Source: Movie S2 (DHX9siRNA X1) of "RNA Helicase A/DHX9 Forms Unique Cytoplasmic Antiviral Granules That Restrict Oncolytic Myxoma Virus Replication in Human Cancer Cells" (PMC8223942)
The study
The authors infect cultured human cancer cells with myxoma virus, a poxvirus that replicates in the cytoplasm, and test what the cellular RNA helicase A/DHX9 does during infection, using siRNA knockdown, reporter viruses, and imaging.

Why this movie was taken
It is one of four movies of DHX9 siRNA-treated cells (one per individual siRNA), to be compared with a movie of infected cells without siRNA. Human 786-0 renal carcinoma cells were transfected with DHX9 siRNA #1 and, 48 h later, exposed for 1 h to vMyx-GFP at a low dose (MOI 0.01), then given fresh medium. Live imaging on an Evos microscope followed after 24 h. Single panel: greyscale transmitted light shows the cell layer; green is GFP expressed by the virus from a synthetic early/late promoter, marking cells with viral gene expression. 25 frames; the frame interval, end time and scale are not stated.

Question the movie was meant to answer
In cells treated with DHX9 siRNA, how does the virus-encoded GFP signal behave over time, and in which cells?

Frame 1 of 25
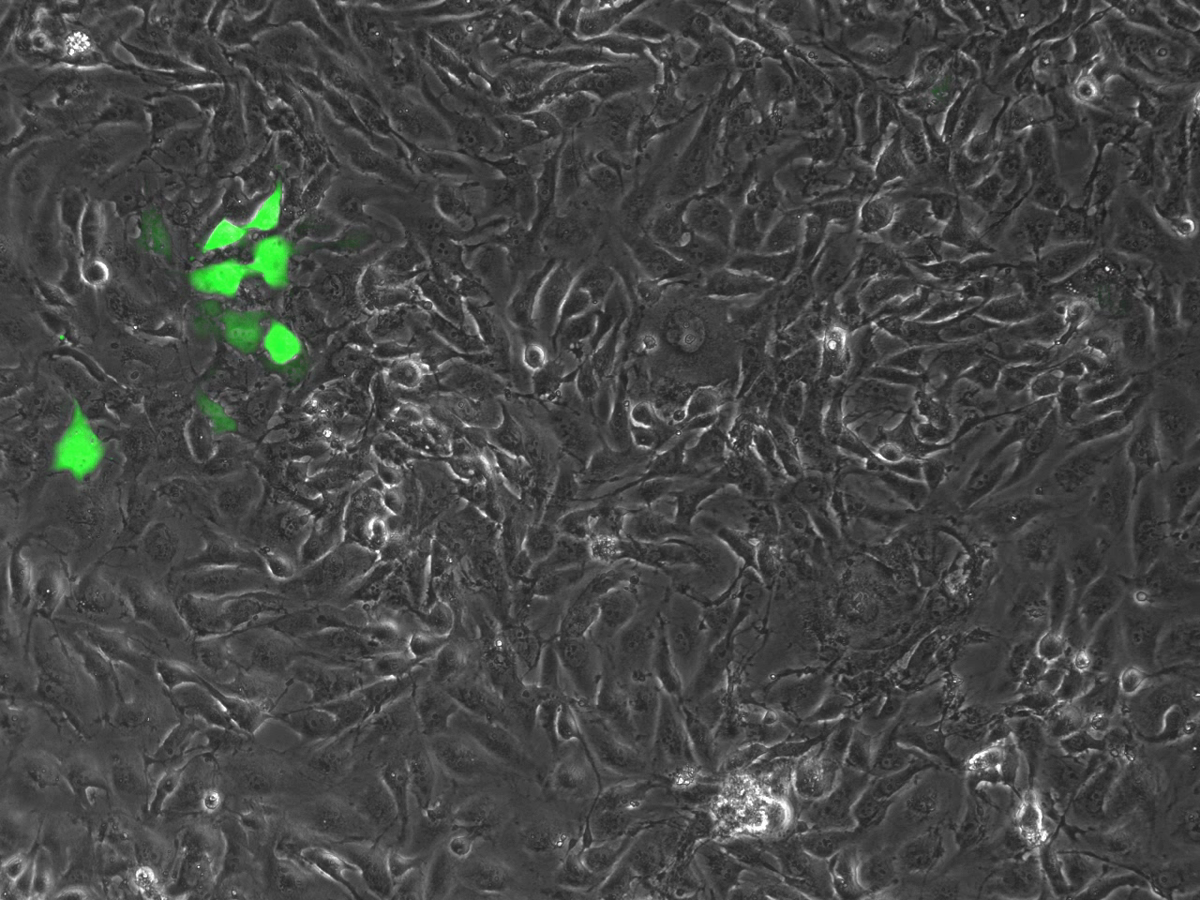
The 786-0 cells form a nearly confluent layer of spindle-shaped and flattened cells, and myxoma virus has taken hold in only one small part of it. Like other poxviruses, myxoma brings its own transcription machinery and replicates entirely in the cytoplasm: early genes are expressed first, then DNA replication in cytoplasmic factories permits late genes and virion assembly. The synthetic early/late promoter works in both phases, so GFP reports viral gene expression but does not by itself prove that progeny are made. DHX9 is a mostly nuclear RNA helicase that can also act in innate sensing of nucleic acids. The experiment asks whether depleting it changes how far infection proceeds and spreads; knockdown itself is not visible here.

About a day after infection, five strongly GFP-positive cells lie close together, with another nearby, while almost all other cells are dark, as expected at MOI 0.01. Several dim cells border the bright ones, suggesting a young focus in which a first infected cell has probably passed virus to neighbours now starting expression. Division of an infected cell or chance co-infection could also contribute. Most bright cells remain spread and attached, one is more compact, so viral expression has not yet caused widespread rounding or lysis.

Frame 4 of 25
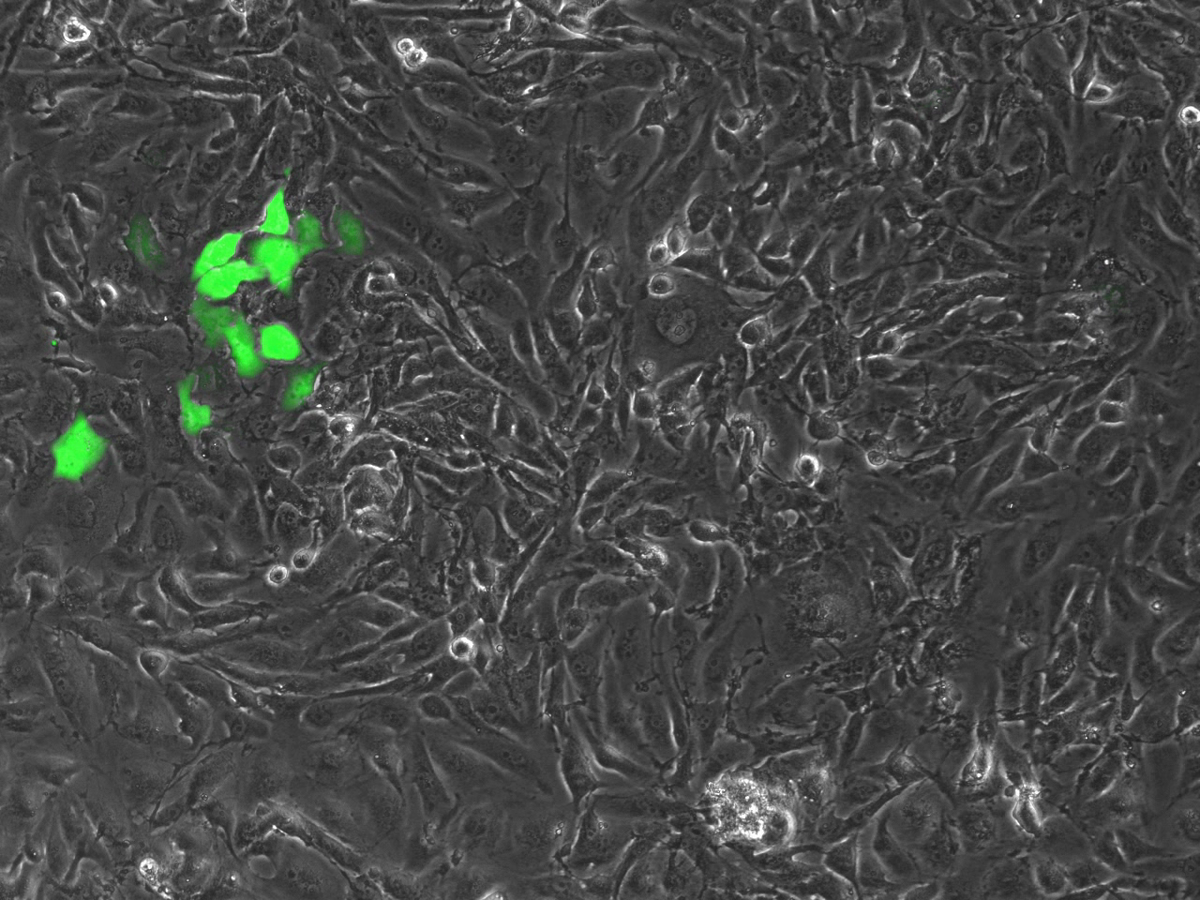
Infection is advancing in the cells around the original focus, while viral expression stays local. Neighbours that were dim or almost dark at the start have accumulated GFP steadily but unequally: of two touching cells just below the cluster, one is now nearly as bright as the core and its partner has tripled to a little under half. The cell curving away below them has climbed to about four-fifths of core brightness and another beside the compact bright cell to over half. Two cells on the upper flank, barely above background in frame 1, are now clearly positive. Each is probably moving from early transcription into genome replication, which multiplies the templates for late expression. The staggered brightness supports the idea of virus passing between neighbours, perhaps by cell-associated virions, although some of these cells may have been infected before imaging began.

The pace is not uniform: one dim cell set apart from the cluster has barely changed, so its infection may be slow or restricted. The first bright cells remain attached, though the isolated one has retracted its pointed extension. Far from the focus, no new strong expression appears, and GFP-negative cells keep moving; a rounded doublet there may be dividing.

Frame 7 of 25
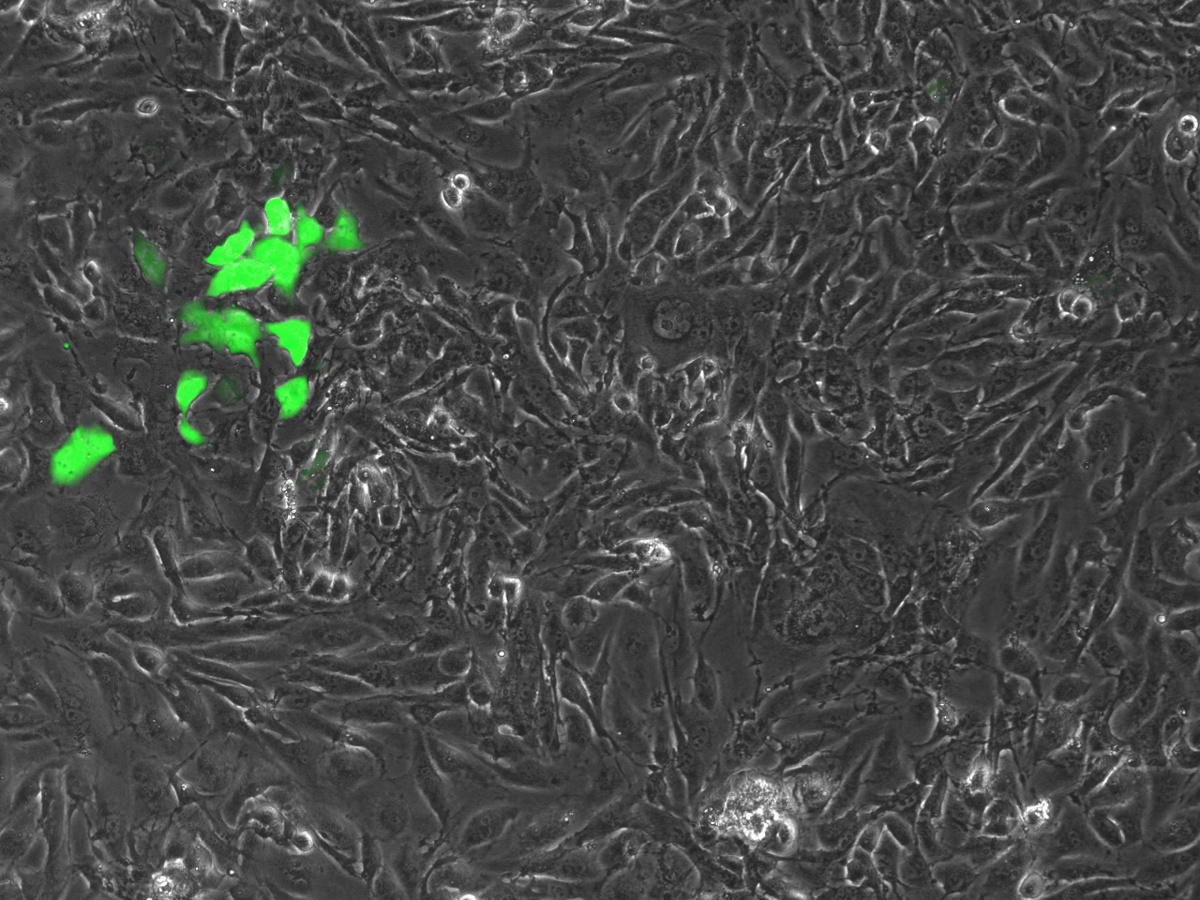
Viral expression is deepening in cells already committed to infection, and a few new cells are starting. On the upper flank, the two dim neighbours have filled with GFP until one nearly matches the core, as expected if genome replication is now supplying templates for late transcription. Two faint new cells appear at the margin, one just beyond the cluster's lower edge and one beyond the uppermost bright cell, fitting short-range spread, although delayed expression from the original inoculum would look the same. Far away, one cell whose trace signal had dwindled since frame 1 shows a trace again, and another remote faint cell has stayed weak; these could be separate slow or restricted infections, but signals this close to background cannot be read as steady change.

Infected cells still remodel and move: the uppermost one has become compact, the curved one has narrowed at its middle, and the isolated one has spread lengthwise again, so its earlier retraction was probably not the start of death. A dim cell enclosed by bright neighbours remains dim, so contact alone does not set the pace. Below the focus, a GFP-negative cell rounded and then became a pair, probably by dividing.

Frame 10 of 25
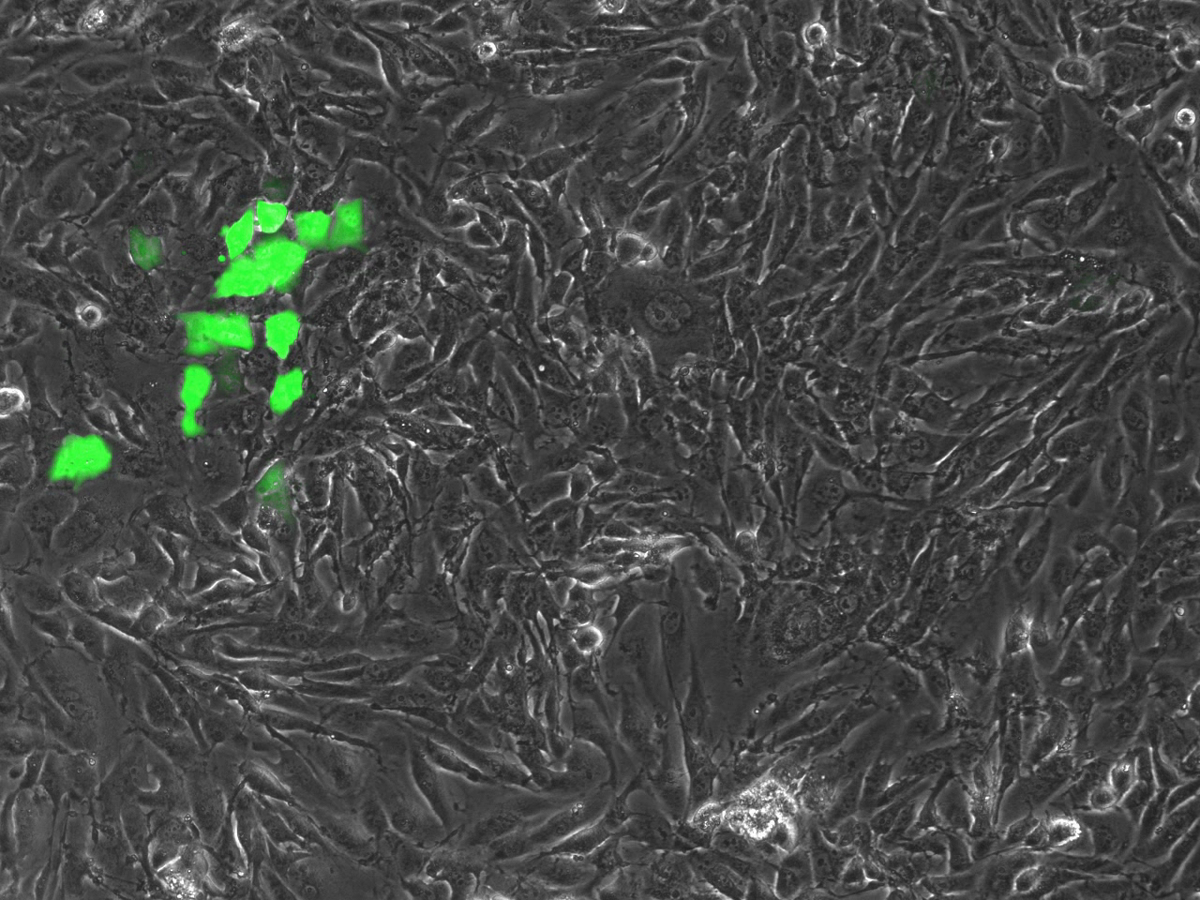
Infection is maturing within the focus rather than opening new territory. The cell beyond the focus's lower edge is building up GFP steadily, so it has a progressing infection and not just a trace of early expression. The two upper-flank cells have filled out and the broad central cell has become more evenly bright, probably as replicated genomes feed late transcription.

Other cells still stall: the one enclosed by bright neighbours stays dim, and the one set apart has gained little. Of the two remote faint cells, one has faded almost to background and the other remains barely detectable. Host restriction or abortive infection could explain this, but so could GFP thinning as a cell spreads. Neither has seeded a second focus.

Infected cells remain attached. The curved one thinned its tail, then refilled it, and a small GFP-filled body, probably a bleb, persists beside an upper cell. Meanwhile a GFP-negative doublet above the focus separated and spread, fitting completed division.

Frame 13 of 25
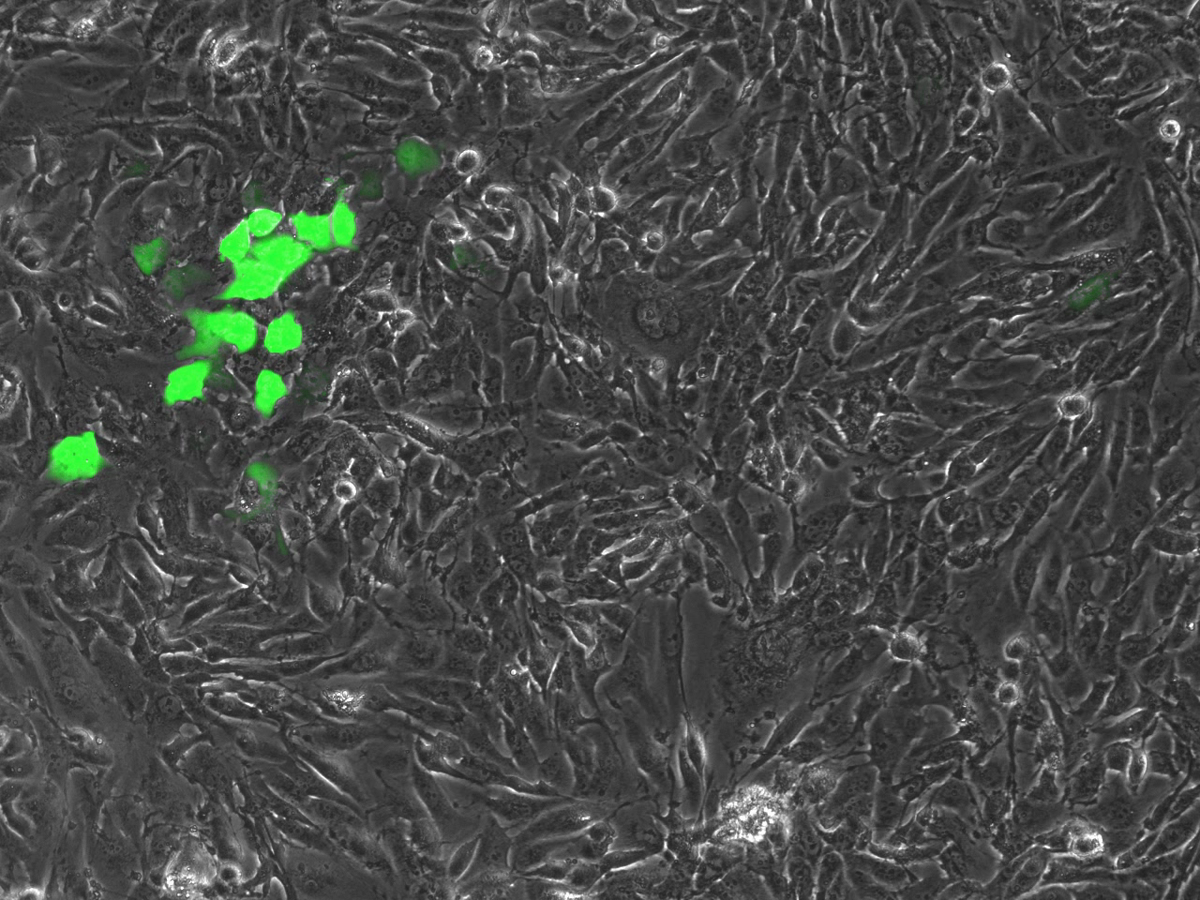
Viral expression is now starting in a second set of cells around the focus, so infection is opening new territory after the earlier pause. Beyond the upper flank, one previously dark cell has become faintly and then clearly GFP-positive, and a weaker one has appeared between it and the bright cells. Other faint cells emerge on the opposite flank, beside the lower bright cells and a short distance away. Their clustering and near-simultaneous onset fit progeny from the mature cells reaching neighbours, though delayed expression from the inoculum remains possible, especially for the more distant cells.

The remote cell that was barely detectable at frame 10 has brightened steadily, so its infection was slow rather than abortive. The enclosed cell stays dim, again showing that proximity does not guarantee strong expression.

Infected cells remain attached and motile: the curved one has drawn in its tail and become compact, while the lower-edge cell has stretched into thin processes. The cells with the longest strong expression show no clear lysis.

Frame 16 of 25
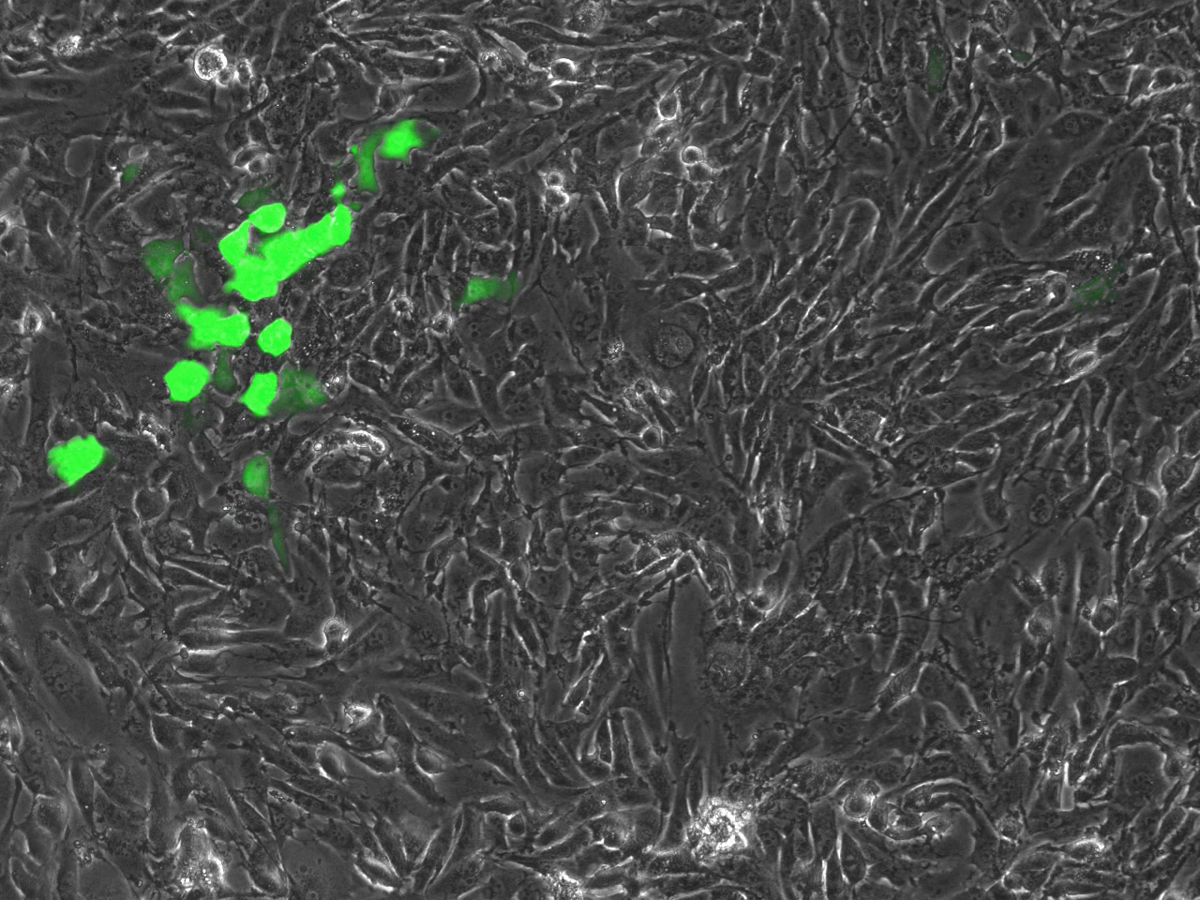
The second set of infections is progressing, so the focus now has a growing rim. Beyond the upper flank, the outer new cell has risen to nearly core brightness and its inner neighbour is clearly positive, a sign that both are probably moving past early expression into replication and late transcription. Cells beside the lower bright pair and a short distance across the layer are still well below the core but brightening, and a trace of signal appears in a cell below the lower bright ones. The enclosed cell between them gains GFP for the first time in several frames, to about a quarter of core brightness, partly perhaps because it has narrowed. This clustered, staggered onset strengthens the case for local spread, although inoculum-delayed infection is still possible.

An upper core cell extends a process toward the new pair, draws it back, then pushes out a GFP-filled knob at the same place, joined to the cell by a narrow neck; it is probably a retracting and re-extending protrusion, and whether it carries virus is unknown. Core cells are rounding up and one has contracted by about a fifth, perhaps early cytopathic change, but none visibly lyses. Their signal looks saturated, so further gains there cannot be judged.

The remote cell has stopped brightening and become more diffuse, so its infection now looks stalled. Two other distant cells show only trace expression.

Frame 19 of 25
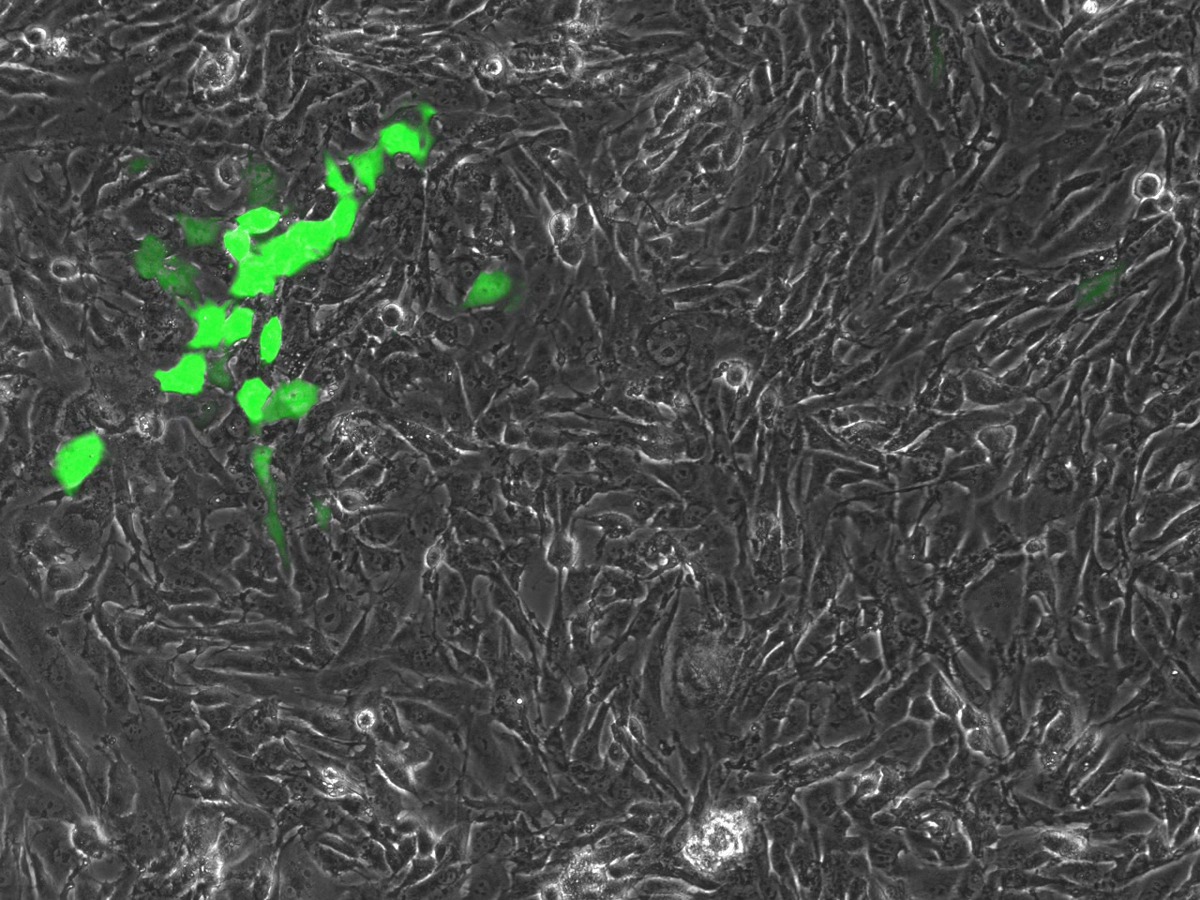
The rim cells are diverging: some have moved into strong viral expression while others stay weak. The cell beside the lower bright one climbs to about three-quarters of core brightness, and the inner cell of the upper pair catches up with its partner. The cell a short way across the layer gains about 70% in total GFP without shrinking, so it is making more of the protein and not just concentrating it, probably because genome replication is feeding late transcription. The two established dim cells on the opposite flank hardly change despite bright neighbours, so they may be earlier in infection or restricting the virus. The enclosed cell also stays well below the core, at under a third, although it is creeping upward.

New expression strengthens in another cell on that flank, beside the uppermost bright cells, and begins weakly in one below the focus, consistent with continued short-range spread.

The knob at the core cell's tip broadens into an angular process bridging toward the upper pair, so this strongly infected cell can still build and reshape protrusions.

Core cells change shape but remain attached without visible lysis. The brightest distant cell gains modestly again, so it is slow and not fully stalled, but it and the other distant cells stay faint and start no second focus.

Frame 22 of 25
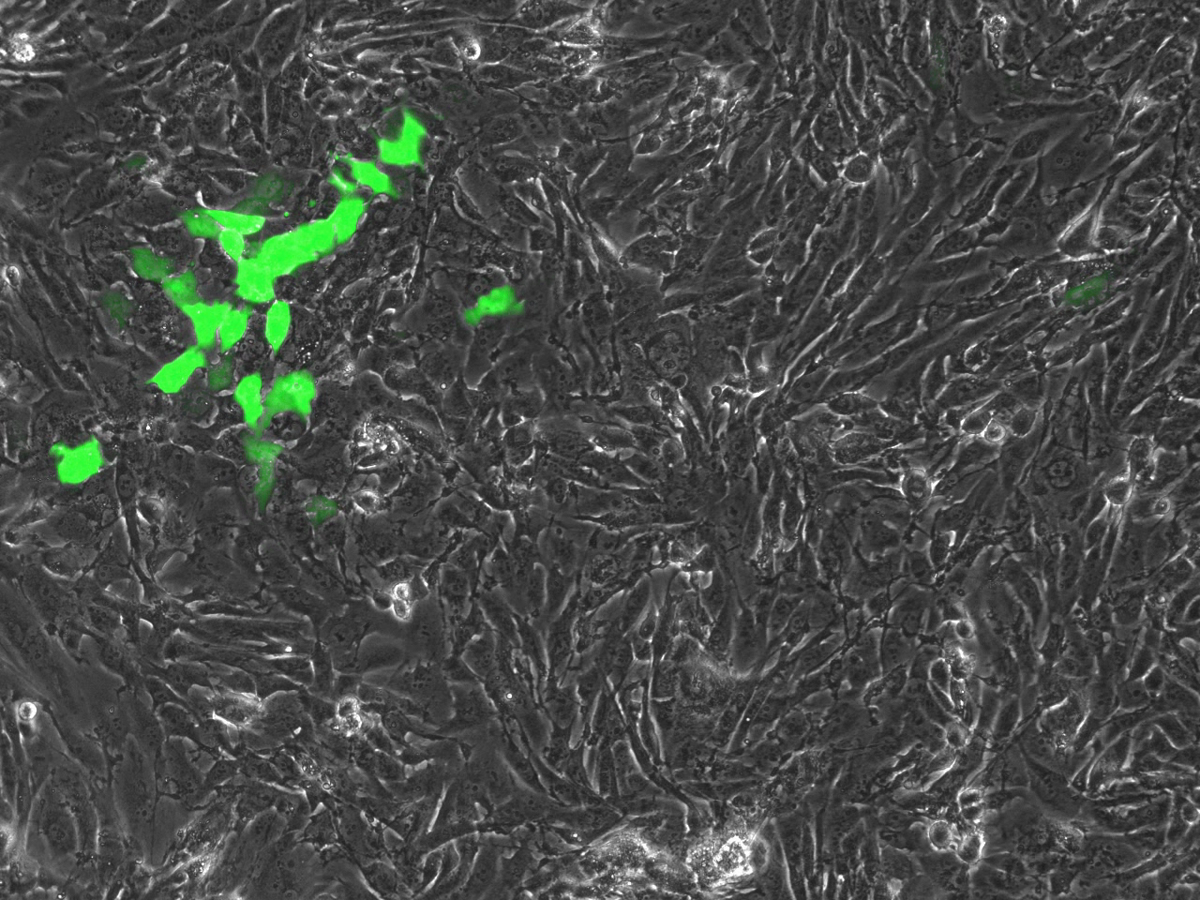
The delayed rim cells are now catching up, so infection is deepening around the focus while reaching only a little further out. On the flank where cells stayed dim beside bright neighbours, the inner cell nearly doubles in brightness as it presses against the core and its outer neighbour rises more modestly, so at least the inner one was early in infection rather than restricting the virus. The newer cell beside the uppermost bright cells also rises, from about a third of core brightness to over half. A new, very faint cell appears just beyond this flank, again fitting short-range spread.

The cell a short way across the layer brightens even as it spreads into an irregular shape, so it is accumulating GFP and not merely concentrating it, probably through late transcription from replicated genomes. The lower elongated cell instead shortens toward the bright pair without a clear gain, and the enclosed cell has levelled off, still dim.

Core cells keep changing shape: one draws out to a point, the bridging process of another narrows, with small GFP-filled droplets near it, and the isolated cell becomes ragged-edged. This could be early cytopathic change, yet none visibly lyses. The remote cells remain faint and seed no second focus.

